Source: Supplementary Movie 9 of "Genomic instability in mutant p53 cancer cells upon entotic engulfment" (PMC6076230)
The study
The authors mix fluorescent human cancer cells that differ in p53 status and follow cell-in-cell structures, in which one living cell (internal) lies inside another (host), to learn what becomes of each cell.

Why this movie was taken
It is one of the time-lapse recordings of host cells after engulfment. The cells are A431 carcinoma cells in co-culture: control CRISPR cells, which express mutant p53 (R273H), and cells with p53 knocked out by CRISPR. The two populations carry different fluorescent proteins, mCherry (red) or eGFP (green), which mark whole cells and show which population a cell belongs to; there is no separate nuclear marker. According to the matching figure, the host is a mutant p53 cell and the internal cell a p53 knockout; host red and internal cell green is inferred from the opening frame, not stated for this movie. Single fluorescence panel, widefield live imaging; the methods give one image every 10 min for time-lapse experiments. No clock or scale bar is visible in the frames seen.

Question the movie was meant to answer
What do the host cell, the internal cell and any progeny do over time?

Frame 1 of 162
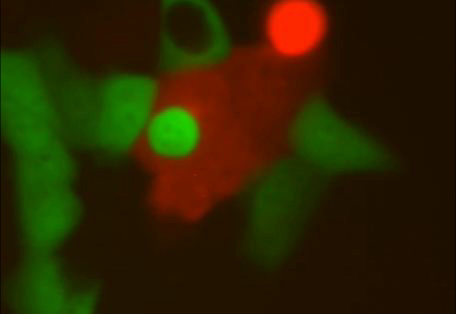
A rounded p53-knockout cell appears to be held inside a spread, living A431 host that expresses mutant p53 (R273H). The eGFP-filled internal cell is compact and sharply bounded near one margin of the thin, mCherry-labelled host, with host cytoplasm around most of it. Widefield imaging cannot by itself exclude a cell lying on top, and the mCherry area could include more than one flattened cell.

In known epithelial cell-in-cell structures, such as those made by entosis, the engulfed cell sits in a host membrane vacuole. It may survive, divide or escape, or be killed as lysosomes fuse with that vacuole. The cargo can also obstruct host cytokinesis, leaving binucleate or aneuploid cells. The movie therefore tests whether this host divides, and how its daughters fare, while the internal cell persists or is digested.

For now the internal cell keeps strong, even eGFP, so its contents seem intact; its brightness probably reflects its rounded thickness and does not prove viability. The host remains spread, with no sign of mitotic rounding. Spread p53-knockout neighbours surround it, one stretched around a large eGFP-free space, perhaps a vacuole. The intensely mCherry-positive sphere beside the host could be a mitotic or a detached, dying cell; one frame cannot decide.

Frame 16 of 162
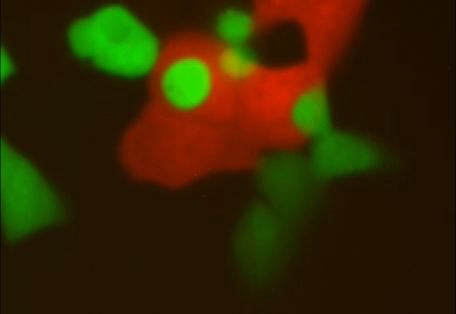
The mutant-p53 host attempts mitosis with its cargo inside, and the division probably fails. It rounds by frame 8, concentrating its mCherry, and presses the p53-knockout cell into a flattened band by frame 9. At frame 10 a deep notch cuts into one side, leaving host lobes on either side of it while the cargo lies elongated between the notch and the opposite cortex. By frame 11 the notch has closed and a single mCherry body surrounds a round cargo again. The host then respreads as one cell between the same neighbours, so no daughter pair forms. This fits a furrow that ingresses and regresses, probably because the cargo obstructs it. Failed cytokinesis would leave one cell with doubled chromosomes and centrosomes, but neither is labelled, and a violent contraction without mitosis is not fully excluded.

The internal cell regains its round shape and strong eGFP, so it is deformable and not visibly digested. Its moulding, and the mCherry rim around it at frame 10, support true enclosure.

Two neighbouring knockout cells round, split and respread. The knockout cell ringing the dark space opens into a crescent, rounds, and becomes two small eGFP bodies, as in division. The dark space stays behind against a mutant-p53 cell, so it may be an unlabelled body or gap rather than that cell's vacuole.

Correction: the opening mCherry area held several cells, so the host is smaller than it seemed, and the bright sphere was mitotic: it split and its products spread.

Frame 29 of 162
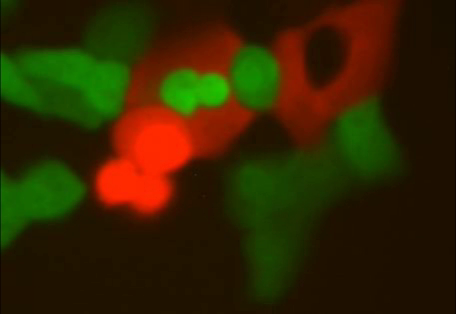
The internal p53-knockout cell divides inside its host. It is still round at frame 19, oval at 20, and by frame 21 two separate, equal eGFP spheres lie within a continuous surround of host mCherry. They then press together and remain a touching pair. The clean split into equal halves with full eGFP is what a completed mitosis looks like, so the engulfed cell was alive and able to cycle, and nothing suggests advanced digestion. At the end the larger daughter dims slightly and puts out a small lobe, either a bleb or an early protrusion. The host stays spread, showing no second mitotic rounding.

A neighbouring mutant-p53 cell rounds at frame 17 and is still an undivided sphere 12 frames later. By contrast, another mutant-p53 cell rounds and splits within about 4 frames, and two knockout neighbours divide and respread. The persistent sphere may be delayed in mitosis or dying; its shape cannot distinguish these.

The two small eGFP bodies that formed beside the host close up into a single oval outline by frame 18, so whether that neighbour's division was completed is unclear.

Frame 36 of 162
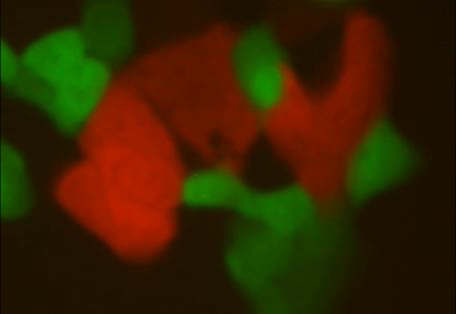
The two p53-knockout daughters leave their mutant-p53 host alive. At frame 30 the larger one extends a lobe toward the host's lower margin; at 31 that lobe crosses the margin as a double-signal patch while its sister, still inside the host's outline, becomes a teardrop pointing the same way. By frame 32 both are elongated and project past the margin, and by 33 both lie just outside the host, touching spread knockout neighbours. The exit takes about three frames, the sister following the same route. Such crawling and spreading probably needs renewed adhesion and actin-driven protrusion, and it would spare both cells from lysosomal digestion.

The host survives: it keeps its mCherry and stays spread, so no lasting rupture is evident. Small dark gaps near the exit side may be vacuole remnants or thin, retracting cytoplasm. Daughters sliding off the host's upper surface would look similar, so full enclosure remains unproven.

The neighbouring mutant-p53 sphere loses its intense, round profile as its cluster spreads, which argues against death; a round contour remains there, perhaps an overlapping or enclosed cell.

Correction: the lobe at frame 29 was probably early protrusion, not fragmentation.

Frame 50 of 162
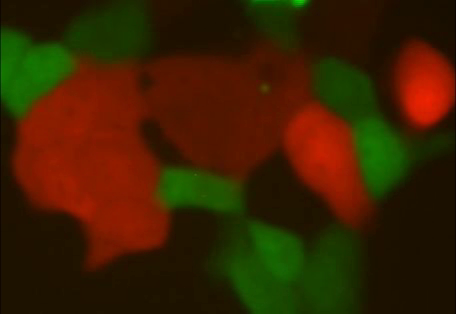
The former mutant-p53 host recovers as an ordinary spread cell, and both p53-knockout daughters attributed to its cargo persist outside it. The host's small dark gaps disappear over about nine frames, and it then broadens, probably by resealing or respreading cytoplasm where the vacuole had been. It does not round for mitosis. The daughters first stay joined by a tapering eGFP strand, perhaps a late intercellular bridge or just stretched contact, then separate while remaining elongated and attached.

A p53-knockout body near the upper edge glows intensely and has small satellites, suggesting blebbing and death. The tiny eGFP spot later seen over the host may be its debris, whether ingested or lying on top, rather than cargo remnant.

The forked mutant-p53 neighbour proves to be two cells: one rounds into an intense sphere at frame 44 and pinches into two lobes at 47. By 49 the lobes have closed into one oval, so it furrows as in division, but whether the daughters stay pressed together or the furrow regresses is unclear. A knockout cell moves into the vacated space.

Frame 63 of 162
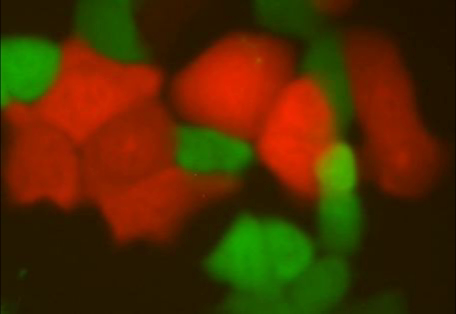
The former mutant-p53 host stays thinly spread until the last two frames, then contracts and concentrates its mCherry while its outline is still angular. Early mitotic rounding is the likeliest reading, though one more frame is needed to separate it from a passing retraction. The neighbours of both genotypes also look brighter at frame 63, but total mCherry and total eGFP rise across the whole field together, by about 40% and 70% over frame 60, so most of that is an imaging change and not evidence of a shared contraction. The released knockout cell at the host's margin shortens but keeps strong eGFP outside it.

The culture goes on dividing. The mutant-p53 neighbour beside the host becomes a sphere by frame 52, pinches into two lobes at 56, and respreads. Two knockout cells also round and split; one new daughter overlaps that mutant-p53 pair, giving both signals. It may lie across the edge or be starting to enter; widefield cannot tell.

The mutant-p53 cell that had rounded earlier spreads into a long, two-lobed shape, supporting division.

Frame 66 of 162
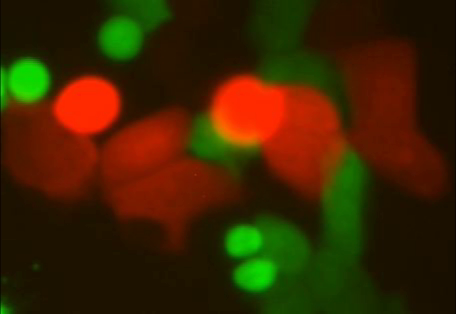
The former mutant-p53 host now enters mitosis, free of its original cargo. Between frames 63 and 64 it goes from an angular, spread cell to a smooth, intensely mCherry-positive sphere, and it stays round through frame 66, as cortical tension draws it up. It has not divided. The released p53-knockout cell lies partly beneath the sphere, giving a double-signal rim, but it extends well beyond the edge, so re-engulfment is not indicated.

This comes about 56 frames after the host rounded for its failed division. A knockout neighbour took about 50 frames between its own two divisions. At the nominal 10 min per frame these cycles would last only 8-9 h, whereas A431 cells double in a mean of about 17 h in other work (PMC4076640), so the frames are probably further apart than 10 min.

The field-wide brightening of frame 63 is gone one frame later, and the neighbours remain spread.

One knockout cell below rounds and splits within about three frames. Two others and a second mutant-p53 cell also become spheres, probably in mitosis, though none has split yet.

The knockout daughter overlapping the mutant-p53 pair elongates along their edge, which favours overlap over entry.

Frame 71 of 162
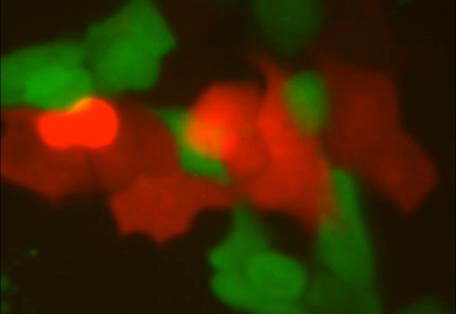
The former mutant-p53 host divides about six frames after rounding, and it appears to divide into three. Between frames 69 and 70 the sphere becomes three mCherry-bright lobes arranged around a small dark centre, each parted from the next by a cleft; by frame 71 they dim and begin to respread. A tripolar spindle would give this pattern, and extra centrosomes inherited from the failed cytokinesis with the cargo inside would explain it. In other work, p53 loss or mutation raises multipolar mitosis in tetraploid cells by impairing centrosome clustering (PMC3208627). One lobe also carries eGFP, because it lies over the released p53-knockout cell, but it stands out in mCherry as strongly as the others. Spindle and DNA are unlabelled. The knockout cell keeps its eGFP and extends past the overlap, so new engulfment is not established.

Mitosis looks efficient in the neighbours. One mutant-p53 cell rounds, splits and respreads within about four frames; the other persistent sphere furrows only now. The knockout spheres split and flatten, confirming mitosis. Beside the dividing host, another knockout cell contracts to an oval overlapping mutant-p53 cytoplasm; early rounding, overlap or entry remain possible.

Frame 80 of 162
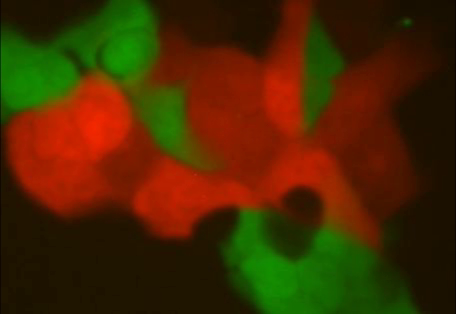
Three mutant-p53 progeny of the host settle and spread, which supports a three-way division. From frame 74 the mCherry resolves into a broad upper cell, a rounder cell below it on the side of the released p53-knockout cell, and a flat cell on the opposite side; all three keep their signal as they thin and respread, so none dies here. How the chromosomes were shared cannot be seen. The double-signal lobe is gone within one or two frames, and the knockout cell lies as an eGFP crescent along the rounder progeny cell's margin, later broadening, so it was overlap and not new engulfment.

The oval knockout cell over mutant-p53 cytoplasm was mitotic: it becomes two touching spheres by frame 73, then flattens into a wedge alongside. The persistent mutant-p53 sphere completes its split and slowly respreads.

A new cell-in-cell may be forming between knockout cells above: one sharply rounded body sits in a spread neighbour with a dark crescent beside it, as expected for a vacuole, although an intercellular gap is possible. From frame 75, a rounded dark space enlarges in a lower mutant-p53 cell, beside a dim patch in the adjoining knockout cell; this could be a vacuole, a gap or an unlabelled body.

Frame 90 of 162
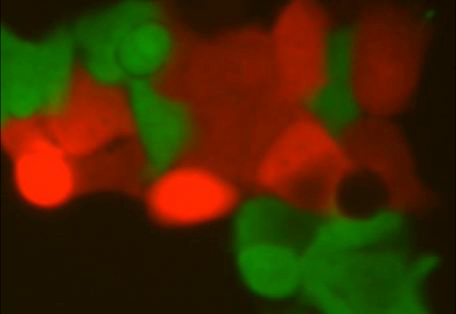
Two mutant-p53 neighbours probably enter mitosis, while the former host's presumed progeny stay thin and spread. At the culture edge one neighbour goes from spread to an intense mCherry sphere within 20 min, at 10 min per frame, and remains round 30 min later; another contracts to a bright oval only in the last 20 min. Neither has cleaved. A dark seam opens beside the first, perhaps because rounding pulls on neighbours.

The knockout cells touching the thin mutant-p53 cells change shape but keep their eGFP and lie outside them, so no re-engulfment is seen.

Among the knockout cells above, the round body keeps its dark rim for 100 min, which favours a vacuole over a chance gap; it now sits at its neighbour's margin, so complete enclosure is unproven.

Below, the mutant-p53 cell's dark space partly refills, while a second, sharper one appears by frame 82 at the border with the next mutant-p53 cell and persists. The knockout cell's dim area also persists under faint eGFP, suggesting thinned cytoplasm over a vacuole or unlabelled body.

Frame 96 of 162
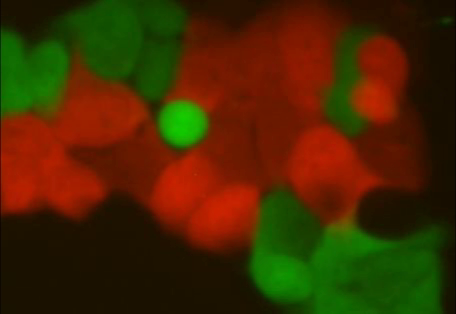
The p53-knockout cell released from the host now probably enters mitosis itself. It can be followed along the host progeny from crescent to wedge; it withdraws its upper tail and becomes an intense, smooth eGFP sphere between frames 95 and 96, although detachment or death is possible. It sits among mutant-p53 cytoplasm, but shows no clear vacuole, so re-entry is not established. The host's progeny stay thin: one broad cell above and two below it, with a dark seam between the lower two by frame 94.

Mitosis spreads through the mutant-p53 neighbours, confirming the divisions suspected earlier. The edge sphere splits by frame 91 and its daughters flatten within two or three frames; the bright oval becomes a sphere, then cleaves between frames 93 and 94. A third mutant-p53 cell rounds only at frame 93 and is two-lobed by frame 95, its lower lobe overlapping a knockout cell.

Correction: the round knockout body above loses its dark rim by frame 92 and spreads beside its neighbour, so stable enclosure is unlikely. Likewise, the sharp dark space below widens and opens toward cell-free ground, favouring an intercellular gap over a vacuole.

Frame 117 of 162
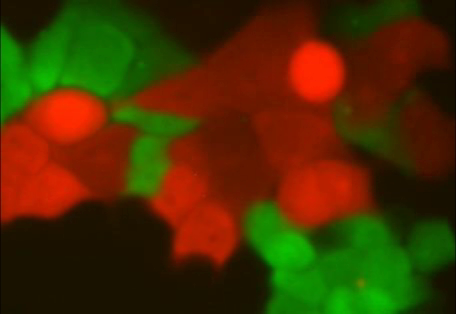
The released p53-knockout cell divides, so a daughter of the engulfed cell not only survived but went on to cycle. Its sphere is two-lobed at frame 98, two frames after rounding, and flattened by about 102. Its eGFP then stretches into a zigzag that resolves into two pieces lying between mutant-p53 cells, probably two daughters that stayed in contact until they moved apart.

The host's three progeny remain spread and thin. The dark seam between the lower two widens and then closes by about frame 113, which fits cell-cell contacts pulling apart and reforming. The upper one now borders an elongated mutant-p53 cell of uncertain origin.

Below them, the mutant-p53 cell with the dark patch becomes an intense sphere by frame 106, furrows by 110, and is respreading as two joined lobes, so that patch did not stop division. Nearby knockout cells round too, and their broad sheet becomes a cluster of smaller cells, suggesting several divisions. Two other mutant-p53 cells now round, probably entering mitosis.

The faint knockout cell at the far edge stretches between mutant-p53 cells, its double signal changing as they shift. This favours overlap; no new enclosure is established.

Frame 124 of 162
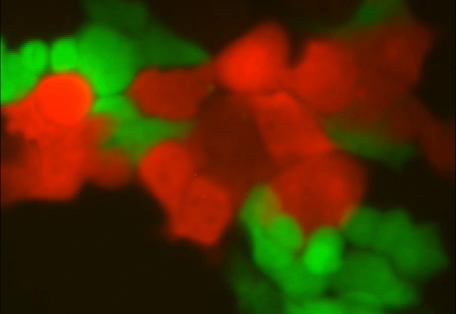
The two mutant-p53 cells that were rounding take different courses. The upper sphere is two small spheres by frame 119, and these have flattened by 121, confirming a fast mitosis. The other stays intensely round from frame 118 without a visible furrow, perhaps because mitosis is prolonged, though arrest or death could look the same.

The host's probable progeny begin to diverge. The thin central one stays spread. Its lower partner, once across the seam from it, becomes a narrower, brighter cell. The broad upper one contracts into a bright mass by frame 124, probably starting to round, although the elongated cell beside it makes its identity less certain. A dark opening appeared at this upper cell's free side by frame 121 and joined cell-free ground as it contracted, so it is probably an intercellular gap rather than a vacuole.

Below the persistent sphere, a thin mutant-p53 cell rounds by frame 121 but blurs and spreads by 124; division is unresolved. The adjacent knockout cell's mixed signal peaks and fades as their edges shift, favouring overlap over engulfment. Knockout cells keep cycling: one above rounds and splits by 124, at least one below splits by 121, and another then rounds.

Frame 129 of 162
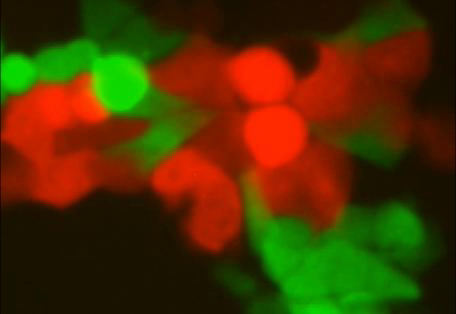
Two of the host's three probable progeny round for mitosis. The narrow lower one goes from angular to an intense sphere between frames 127 and 128; the upper one drew up more gradually and is a sphere from about frame 125. Neither has cleaved, and the thin central progeny stays spread. The lower cell can be followed from the three-lobed division with fair confidence; the upper one's origin is less certain. The lower cell's mitosis comes about 58 frames after that division, close to the roughly 56 frames between the host's own two mitoses, so it fits one ordinary cycle in this culture.

The persistent mutant-p53 sphere was in a prolonged mitosis, not dying. After staying round for about ten frames, it splits between frames 127 and 128 into two bodies that begin to respread. One lies against a newly rounded p53-knockout cell, and the double signal is confined to their shared edge, which favours overlap over engulfment.

Below, the rounded knockout cell becomes two lobes by frame 125 and flattens soon after. Two adjoining mutant-p53 cells shift into an arc, opening a notch at their outer edge.

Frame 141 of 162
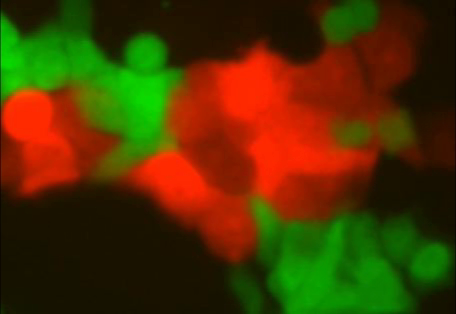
A descendant of the host divides into three. The lower progeny sphere is single at frame 130; at 131 it is replaced by three intensely mCherry-positive bodies, one beneath the still-intact upper sphere and two lower down. All three remain separate, flattening territories through frame 134 and spread into one bright group by 135. They arise together where one sphere had been, and none shrinks back like a bleb. A second tripolar mitosis in the same lineage fits extra centrosomes passed on from the failed cytokinesis, though lineage tracing in this crowded sheet is probable and not certain.

The upper sphere, another probable progeny cell, stays round for about 16 frames, then turns irregular by frame 141 with no visible furrow. It may be leaving mitosis undivided or starting to die. Its elongated neighbour, by contrast, rounds by frame 135, splits at 138 and is flattened by 141. The thin central progeny cell does not round.

Knockout cells cycle too: the large sphere splits by 133, and two faint cells later split. One last daughter lies over mutant-p53 cytoplasm; overlap is likelier than entry so soon after division.

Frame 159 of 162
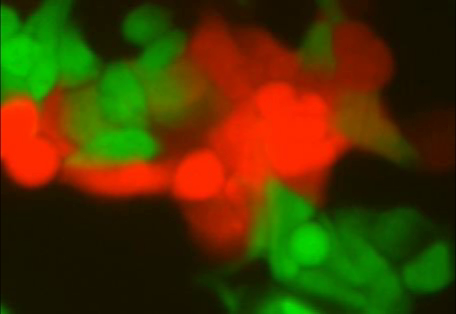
The long-rounded upper cell, probably one of the host's progeny, detaches without dividing in view. It becomes ragged by frame 144, is a compact, intense body at the top of the culture by 147, and slips out of the field at 149. Some 20 frames of rounding, no furrow and then loss of adhesion suggest mitotic failure and probably death, but its death is not seen.

Ordinary divisions continue. The wedge-shaped mutant-p53 cell below the thin central cell rounds by frame 150 and is two-lobed by 153. One daughter has flattened along the edge by 159 while its sister is still round. Beside it, a p53-knockout cell goes from sphere to two bodies within about three frames, then flattens.

In the group formed by the three-way division, one intense body rounds by 153 and the group is lobed by 159. This is only about 22-28 frames after that division, under half to about half of the cycles seen here, so blebbing or a neighbour dividing is likelier than another round of mitosis.

The faint knockout daughter over mutant-p53 cytoplasm rejoins another knockout cell and spreads, supporting overlap. The thin central progeny cell stays unrounded but increasingly covered.

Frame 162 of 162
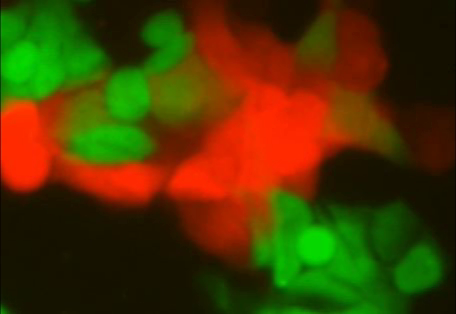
The last round mutant-p53 daughter re-adheres, completing the division seen near frame 153. It is still spherical at frame 161, then flattens into a wedge in the next frame, well behind its sister. The lobes on the bright group of probable host descendants also smooth out and merge, which fits post-mitotic respreading or bleb retraction and does not settle how many cells it contains.

At the culture edge, the notch between two mutant-p53 lobes fades into one smooth outline. The daughters may be pressing together, or cytokinesis may be regressing; saturated mCherry hides any boundary. A p53-knockout sphere in the lower cluster stays round without a furrow, so mitosis or enclosure remains possible.

Overall, both partners survived. The cargo divided inside the host, left, and at least one of its daughters divided again. The host failed one division around its cargo, then divided into three after release. Of those probable progeny, one divided into three again, one rounded for a long time and detached, and one stayed spread throughout. Ploidy remains unmeasured.

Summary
In a cell-in-cell structure, a living cell sits in a host vacuole, where it can be digested, divide or escape. Here an eGFP-positive p53-knockout cell appeared enclosed by an mCherry-positive mutant-p53 host. At frames 8-11 the host rounded, furrowed from one side against its cargo, then reopened into a single cell: a probable failed cytokinesis. The internal cell kept its eGFP and divided inside the host between frames 20 and 21. By frame 33 both daughters had crawled out. The host's dark gaps closed by about frame 45. It rounded again at frame 64 and at frame 70 split into three lobes, which spread as three progeny. One released knockout cell divided outside at frame 98. At frame 131 a probable progeny cell of the host also split into three. Another rounded from about frame 125, never cleaved in view and left the field at 149, while the third stayed spread. Times are given in frames: 50-60 frames separate successive mitoses, which at the nominal 10 min would be only 8-10 h, against a mean A431 doubling of about 17 h in other work (PMC4076640), so the real interval is probably longer.

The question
The movie answers most of this. The internal cell survived, divided (frame 21) and left as two viable daughters (frames 30-33), at least one of which later divided (frame 98). The host's first division probably failed around the cargo (frames 8-11); after release it divided into three (frames 70-76). Of its probable progeny, one divided again, into three (frame 131), one detached after long rounding with its fate unseen, and one did not divide by frame 162. I saw no convincing digestion, host death or re-engulfment. Full enclosure is supported by the moulding and mCherry rim at frames 9-10 but not proven in widefield. Ploidy is unmeasured, and descendant identities in the crowded sheet are probable, the upper progeny cell's least so.

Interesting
First, a failed division was followed by a three-way division of the host and another in a probable descendant. Blocked cytokinesis would leave extra centrosomes, and p53 loss or mutation is known to raise multipolar mitosis in tetraploid cells by impairing centrosome clustering (PMC3208627). Confidence is fairly high for the host's three lobes, moderate for the descendant's lineage, and low for the cause, since neither DNA nor centrosomes are labelled. Confocal imaging of both, comparing hosts with cargo-free siblings, would test it.

Second, mutant-p53 cells differed in mitotic timing. Several split within about four frames, but one stayed round for about ten before splitting (frames 127-128), and a probable host progeny cell stayed round longer, then detached. Prolonged rounding is well supported; its cause is not. Chromosome and spindle-checkpoint reporters in both genotypes could distinguish arrest from slow alignment.

Third, the cargo's division came about ten frames before escape. Division may weaken the vacuole or create motile daughters, but one case could be coincidence. Confidence is low to moderate. Blocking internal-cell mitosis and imaging vacuole-membrane and lysosome markers would test the link.

